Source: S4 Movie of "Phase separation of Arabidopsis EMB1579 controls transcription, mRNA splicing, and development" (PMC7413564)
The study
The authors examine what EMB1579, a plant-specific protein, does in Arabidopsis growth and development. They study the bodies it forms in root cell nuclei, and test how the purified protein behaves on its own in a test tube.

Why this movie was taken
It belongs to the in vitro part. There are no cells in view. Full-length recombinant EMB1579, made in Sf9 insect cells, was placed in buffer (Tris pH 8.0, KCl, DTT) with the crowding agent PEG 3350 and put in a flow chamber on a poly-L-lysine-treated coverslip. The rounded objects are bodies (called condensates or compartments) of this protein. Imaging is by DIC optics, so the grey relief shading is optical and no fluorescent marker is shown. Single panel; one frame every 10 s, with a printed clock from 0 to 1990 s. The coloured arrowheads were added by the authors to point out particular bodies or events. Scale bar 5 µm according to the movie caption.

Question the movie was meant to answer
How do bodies made of purified EMB1579 behave over time, in shape, size and contact with their neighbours, and what does this suggest about their physical state?

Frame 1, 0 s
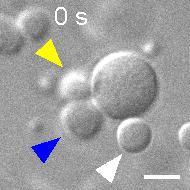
Purified EMB1579 has separated from the buffer into a protein-dense phase, and the rounded bodies here are that phase surrounded by dilute solution. No other protein, nucleic acid or membrane was added, so whatever holds them together comes from EMB1579 itself, probably many weak contacts between its chains. PEG 3350 favours this by crowding the protein, while salt would tune any charge-based contacts. In root nuclei EMB1579 also forms bodies, and this assay asks what physical state the protein can adopt alone.

The test is mechanical. In a liquid, surface tension rounds each droplet, and touching droplets merge and relax into one larger sphere, at a rate set by tension against viscosity. A gel or solid aggregate would stick without rounding up.

At the start, a body about 9 µm across has three neighbours of roughly 4–6 µm crowded against it. All have smooth, circular outlines, which suggests that tension has already shaped them. Their outlines remain separate, so no merger is evident yet. The two on one side are blurrier and probably sit at another height, so some apparent contacts may only be overlap. Roundness alone cannot exclude droplets that have since hardened; what happens at these contacts will be more telling.

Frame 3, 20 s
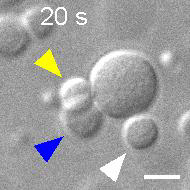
The EMB1579 droplets are jostling rather than merging. The smallest body beside the large one has shifted by about 1 µm toward its lower neighbour and sharpened as it came closer to the focal plane. The two now overlap in projection, yet the rim of one can be followed across the other, so each still has its own interface. They probably lie at different heights, which supports the earlier suspicion that some contacts are only overlap.

The droplet on the other side has also slipped about 1 µm along the edge of the large body, which hardly moved. Because neighbours move independently, this is not stage drift; thermal motion is probably enough for droplets this size, with settling or weak flow as alternatives. The slip suggests that this droplet is not firmly stuck to its neighbour or to the coverslip.

No neck has formed, but 20 s of proximity says little about fluidity: a thin film of buffer may still separate the surfaces.

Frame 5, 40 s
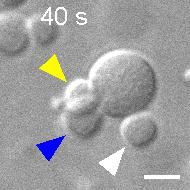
The EMB1579 droplets are closing the gaps between them, and one contact may be turning into a junction. The smallest droplet moved about 0.5 µm toward the large body over two successive 10 s steps, and the strip of buffer visible between them at 20 s is gone. Their outlines now meet at a sharp notch, and much of the boundary below it is hard to follow. That could be the start of a neck where the film between them has drained and ruptured, but a short piece of rim still runs into the notch, so overlap at different heights remains possible. The overlapping lower neighbour still shows its own interface.

The droplet on the other side has also moved about 0.3 µm closer to the large body, so that their edges now meet or overlap.

If the first contact is true fusion in a fluid phase, surface tension should widen the notch and draw the pair toward one sphere; a persistent notch would favour overlap, mere adhesion or a very viscous or gelled protein phase.

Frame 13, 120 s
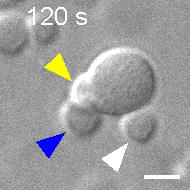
The smallest EMB1579 droplet is fusing with the large body. Their notch has opened steadily into a shallow shoulder, while the small droplet's far edge has been drawn about 1 µm inward. Simple overlap would not smooth the outline this way, so the contact suspected at 40 s now looks like a true neck, filled by protein flowing down the pressure difference set by surface tension. A faint seam remains, so the merger is incomplete. A pair this size still relaxing after 80 s implies a viscous phase with low tension, although drag from the coverslip may also slow it.

The small droplet probably also took up a satellite about 1 µm across: the satellite disappeared within 10 s as the droplet bulged on that side, then rounded off. Drift out of focus is less likely.

The lower neighbour overlaps the small droplet less as the latter is pulled away, and keeps its own outline. The droplet on the other side also remains separate, so contact does not guarantee rapid fusion.

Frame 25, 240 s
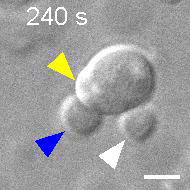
The fused EMB1579 body is now relaxing as one droplet. Its shoulder has flattened from a shallow dip into an almost straight flank, the smaller lobe's far edge has moved in by about 0.7 µm, and the seam is hard to trace. Protein is presumably still flowing out of the more curved end, where surface tension makes the pressure higher. The dip filled mostly by about 200 s, and later change is slighter, as expected when curvature differences, and so the driving force, shrink. The body remains egg-shaped, so relaxation over roughly 10 µm takes minutes: flow is slow, but not arrested as in a rigid aggregate. Friction with the coverslip may contribute.

Bright patches inside the body are probably small droplets passing above or below it. Blurred droplets of similar size lay just outside the merged end at 200-220 s, and the patches then shifted from that end across the body between 230 and 240 s. Buffer-rich pockets trapped in the viscous protein should not cross it so quickly.

The lower neighbour and the droplet on the other side have both edged about 0.3-0.5 µm toward the big body, yet keep their own rims. Neither shows a neck, so film drainage or height differences may still be delaying their fusion.

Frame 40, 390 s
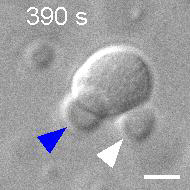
The fused EMB1579 body has almost erased the mark of its first merger, and its lower neighbour is now engaging it more deeply. The former shoulder has become a smooth, gently convex flank, as continued slow flow under surface tension would produce, although the body is still elongated.

The lower neighbour overlapped the body with its own rim still traceable until about 360 s. By 390 s their outer notch is shallower and a curved seam crosses the overlap, most of the change coming in the last 10 s. This abrupt change may mean the film between them has ruptured, but both rims are still partly visible, so one droplet sliding over the other is not excluded. The droplet on the other side remains unfused.

The bright patches inside the body were gone by 260 s, when a small bright droplet appeared just beyond the body's far side. That supports a droplet having drifted past at another height rather than trapped buffer pockets. Another droplet, about 3 µm across, came into view nearby at 280-290 s and then lingered while its contrast changed, probably because its height shifted.

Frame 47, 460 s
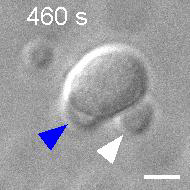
The lower neighbour is probably merging into the large EMB1579 body. Between 390 and 440 s their outer notch filled into one smooth arc, and the neighbour's rim that had crossed the body's interior disappeared. If the body had only slid over it, that rim should have stayed visible, so film rupture with protein flowing into the new neck fits better. The body's flank beside the former notch bulged outward by about 1 µm, while its opposite end retreated by about 0.7 µm, so some movement of the whole body may contribute.

A crescent of the neighbour still projects behind a sharp seam, little changed since 440 s, so the merger is incomplete or part of the neighbour still lies at another height. This notch vanished sooner than the first one, perhaps because deep overlap let a wide neck open.

The droplet on the other side moved about 1 µm closer and now presses against the body, but keeps its own rim.

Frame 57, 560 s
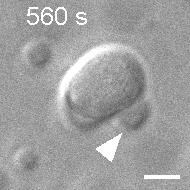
The lower neighbour is being absorbed further into the large EMB1579 body. The body's flank at the new junction spread outward by about 0.7 µm, and its rim now runs smoothly around the crescent, while the far end retreated only about 0.3 µm. That looks more like protein flowing into the merged region than the whole body shifting. A fainter inner seam persists, so mixing or levelling in height is probably still incomplete.

The body may also have captured a small droplet. A speck approached at nearly 3 µm per 10 s, reached the rim beside this junction at 520 s and lay inside the outline as a bright spot at 530 s. There it stopped, staying within about 0.7 µm as it faded up to 560 s. A droplet merely passing above or below would probably have kept moving, so uptake or sticking to the body is more likely.

A 3 µm droplet wandered past at roughly 2 µm per 10 s and changed direction without fusing, consistent with thermal motion, perhaps with weak flow. The similar-sized droplet beyond the body barely moved, so it is probably held by the coverslip.

The droplet on the other side crept about 0.5 µm closer, yet the boundary between it and the body remains traceable.

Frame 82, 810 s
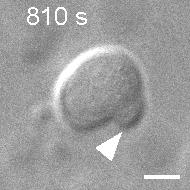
The large EMB1579 body has finished taking in its lower neighbour, while the droplet on the other side presses into it without yet clearly fusing. The neighbour's inner seam faded gradually and was nearly gone by about 730 s, while the flank there spread outward by roughly 0.7 µm. This suggests that the protein levelled into one continuous phase.

The droplet on the other side crept about 0.4 µm further toward the body. Its outer notch flattened, and by about 770-810 s the two outlines run smoothly into each other on that flank. Overlap alone could produce that, because a droplet tucked against a larger one at a different height can share its edge. Part of the droplet's own rim can still be followed inside the overlap, and the opposite notch is still sharp, so two interfaces probably remain. The two have been close since 40 s, so film drainage or a height difference, rather than flow within the droplets, may be setting this delay.

The upper droplet blurred in place, more likely by changing height than by dissolving. A droplet about 2 µm across appeared near the body at 770 s and is the blurred one beside it at 810 s; no fusion is evident.

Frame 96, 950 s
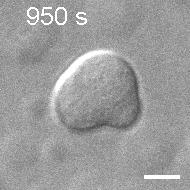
The large EMB1579 body has opened a wide neck with the droplet on the other side. Up to 900 s their notch stayed sharp and parts of the droplet's rim could still be followed. At 910 s, one 10 s step later, the notch had become a broad, shallow saddle and the inner rim was gone, as expected if the remaining film ruptured and protein flowed into the strongly curved cleft. A wait of some 14 minutes followed by change within 10 s suggests that opening the contact, not flow, was limiting.

The response reaches beyond the junction: the flank on the droplet's side has drawn in by about 0.5 µm, and the body's opposite flank has flattened, perhaps as protein redistributes. The body's whole margin sharpened in the same step while the blurred surroundings stayed the same. The body therefore probably changed its own height or profile as the two joined, although sharper focus may account for part of the new outline. The saddle changes little from 920 to 950 s, so slower rounding remains.

The small blurred droplet nearby faded without visible contact, probably by leaving focus.

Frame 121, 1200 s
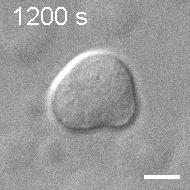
The merged EMB1579 body is now relaxing only slowly. Its flank opposite the saddle has gone from nearly straight to gently convex, and the last-joined lobe has drawn in by roughly 0.3 µm. This fits protein still creeping under surface tension, although the whole body also shifted slightly in the same direction as the lobe, so not all of that movement is flow.

The saddle is only about a quarter shallower after 250 s, from roughly 0.6 to 0.45 µm deep, whereas the first merger's dip filled in about 160 s. In other condensates fusion time grows in proportion to droplet size (PMC8514506), but body and droplet were each only some 10-20% wider in this merger than in the first, so size explains little of the difference. A shallow saddle provides little driving force, and grip on the coverslip or gradual stiffening of the protein phase could also hold it; the movie cannot separate these.

A bright inner edge now follows the lobe. It varies with focus, so it more likely reflects a sloping or differently raised margin than a surviving boundary. No new droplet joined.

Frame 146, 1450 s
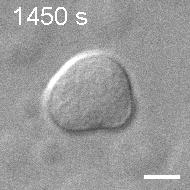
The merged EMB1579 body is probably still flowing, but only just. The dip where the last droplet joined has become a little shallower, from roughly 0.45 to 0.3 µm deep, leaving that side almost straight. The body's overall length and breadth barely changed, as expected if surface tension moves a little protein locally into the concave cleft. The body's margin also sharpened slightly over the same period, so part of this small change may come from focus rather than flow. It therefore fits slow relaxation better than complete arrest, without excluding a phase that is stiffening or held by friction at the coverslip.

The body remains D-shaped about 500 s after this neck opened, with a tighter curve at the last-joined lobe, where pressure should still be higher. The bright inner edge along the lobe persists, so its margin probably still slopes or sits at a different height.

The body also shifted about 0.6 µm, but blurred features nearby moved similarly, so this is probably field drift and says little about its grip on the coverslip.

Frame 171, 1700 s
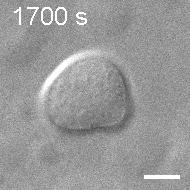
The merged EMB1579 body barely changed shape over these 250 s, so its relaxation has become very slow. The side where the last droplet joined stays almost straight, with at most a trace of the old dip, and the outline is still D-shaped nearly 800 s after that neck opened. A lack of driving force could explain only the dip: the tight curves at either end of the straight side should still push protein toward flatter regions. Something probably resists this, either high viscosity, gradual stiffening of the protein phase, or a margin pinned to the poly-L-lysine coating; the movie cannot say which. The first merger erased its dip in under 3 minutes between droplets of comparable size, so the viscosity shown then seems too low to be the only cause.

The projected size is also steady, so there is no sign of the body dissolving or growing appreciably at the expense of other droplets. It moved about 0.5 µm together with the blurred background, so this is probably field drift, and its far margin blurred, probably through a focus change. No droplet joined.

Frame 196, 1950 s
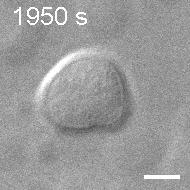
The merged EMB1579 body did not round up any further, and the side where the last droplet joined shows a shallow dip again. The dip is traceable from about 1740-1780 s and is roughly 0.3-0.4 µm deep by 1950 s. Surface tension should fill such a cleft, so the protein is unlikely to have flowed back out of it. The margins also broadened and a second inner line appeared along the last-joined lobe, so the focus has probably moved to a height where the old saddle survives. Uneven wetting or pinning at the coverslip could produce such a difference with height, though contraction of a stiffening body is not excluded.

A dip that reappears with blur shows that small changes in its depth cannot by themselves reveal flow or arrest. The opposite flank lies about 0.6 µm further out, but blur and drift could explain that, since the projected area is unchanged. The earlier mergers still indicate a fusing, viscous fluid; whether the protein remains fluid this late is unresolved.

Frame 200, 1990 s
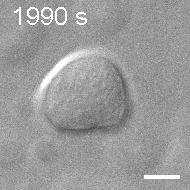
The merged EMB1579 body shows no clear new flow in these last 40 s. The dip at the last junction shrank from roughly 0.4 µm at 1950 s to about 0.2 µm by 1980-1990 s, while the margins sharpened and the lobe's second inner line weakened. A dip that took minutes to fill earlier is unlikely to refill within 40 s this late, so its return and loss probably reflect focus passing through a body whose edge differs with height. This makes the contraction I left open at 1950 s less likely.

Over 33 min, three neighbours joined one body, and their notches and inner boundaries largely disappeared. Purified EMB1579 can therefore form a viscous, liquid-like phase on its own, with contact opening often the slow step. The body is still D-shaped over 1000 s after the last neck opened, so late stiffening or pinning to the coverslip remains possible. In another movie of this study, a half-bleached EMB1579 condensate about 1.4 µm across became nearly even again within 40 s, so molecules can move inside a small one. Whether they still do in this old, large body would need the same test here.

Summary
Purified EMB1579 forms a protein-dense phase in crowded buffer, without any other macromolecule except PEG. Surface tension probably drives this phase to round and merge, while viscosity, buffer films and the coverslip slow it. At 0 s, a 9 µm body has three separate neighbours of about 4-6 µm. The smallest made contact by about 40 s, and its notch became a shoulder by 120 s and a nearly straight flank by 240 s. The lower neighbour overlapped the body, then its outer notch filled at about 390-440 s; a seam still visible at 560 s was nearly gone by 730 s. The last neighbour stayed close for some 14 minutes, with a sharp notch and a traceable rim, before the notch opened into a shallow saddle between 900 and 910 s. The single remaining body then relaxed very slowly. It is D-shaped at 1450 s and still so at 1990 s. Later returns of the dip probably reflect focus.

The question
The bodies move, touch, fuse and partly relax toward smoother outlines, so EMB1579 alone can form a viscous, liquid-like phase. The movie answers this partly. Fusion is clear from the separate outlines at 0 s, the merged first pair at 240 s, the fading seam of the second merger at 560 s and the single body at 1450 s. Simple adhesion or overlap would have left notches and inner rims. The late state is unresolved: the body does not become circular between 1450 and 1990 s, so stiffening or surface pinning remains possible. Shape also cannot show whether molecules exchange inside the body or with the buffer. In the study's half-bleaching movie, a condensate about 1.4 µm across became nearly even within 40 s, which shows internal movement in a small one but not in this large, older body.

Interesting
1. Neighbours waited very different times before fusing, and the last notch then opened within about 10 s, while the surroundings stayed unchanged. Film drainage or interfacial charge may limit fusion. Confidence is moderate, because height differences could mimic waiting. Pushing droplets together with optical tweezers at several salt concentrations would test this.

2. Rounding nearly stopped while the body was still D-shaped. The first merger's dip filled in about 160 s, and the last pair was only some 10-20% wider, so size explains little. The protein may harden with age, as a different condensate protein does over hours (PMC10367440), or its edge may be pinned to poly-L-lysine. I am confident of the shape, not the cause. Photobleaching and fusing young and old droplets on passivated glass would separate these.

3. The final body covers roughly 100-110 µm², whereas one sphere holding the volume of the four starting droplets, if those were spheres, would cover about 85 µm². The protein may have flattened and wetted the coverslip, as other condensates do on untreated glass (PMC10367440, PMC10586374), although unseen droplets could have joined from above. Confidence is low to moderate; confocal stacks of labelled protein would measure contact angle and volume.

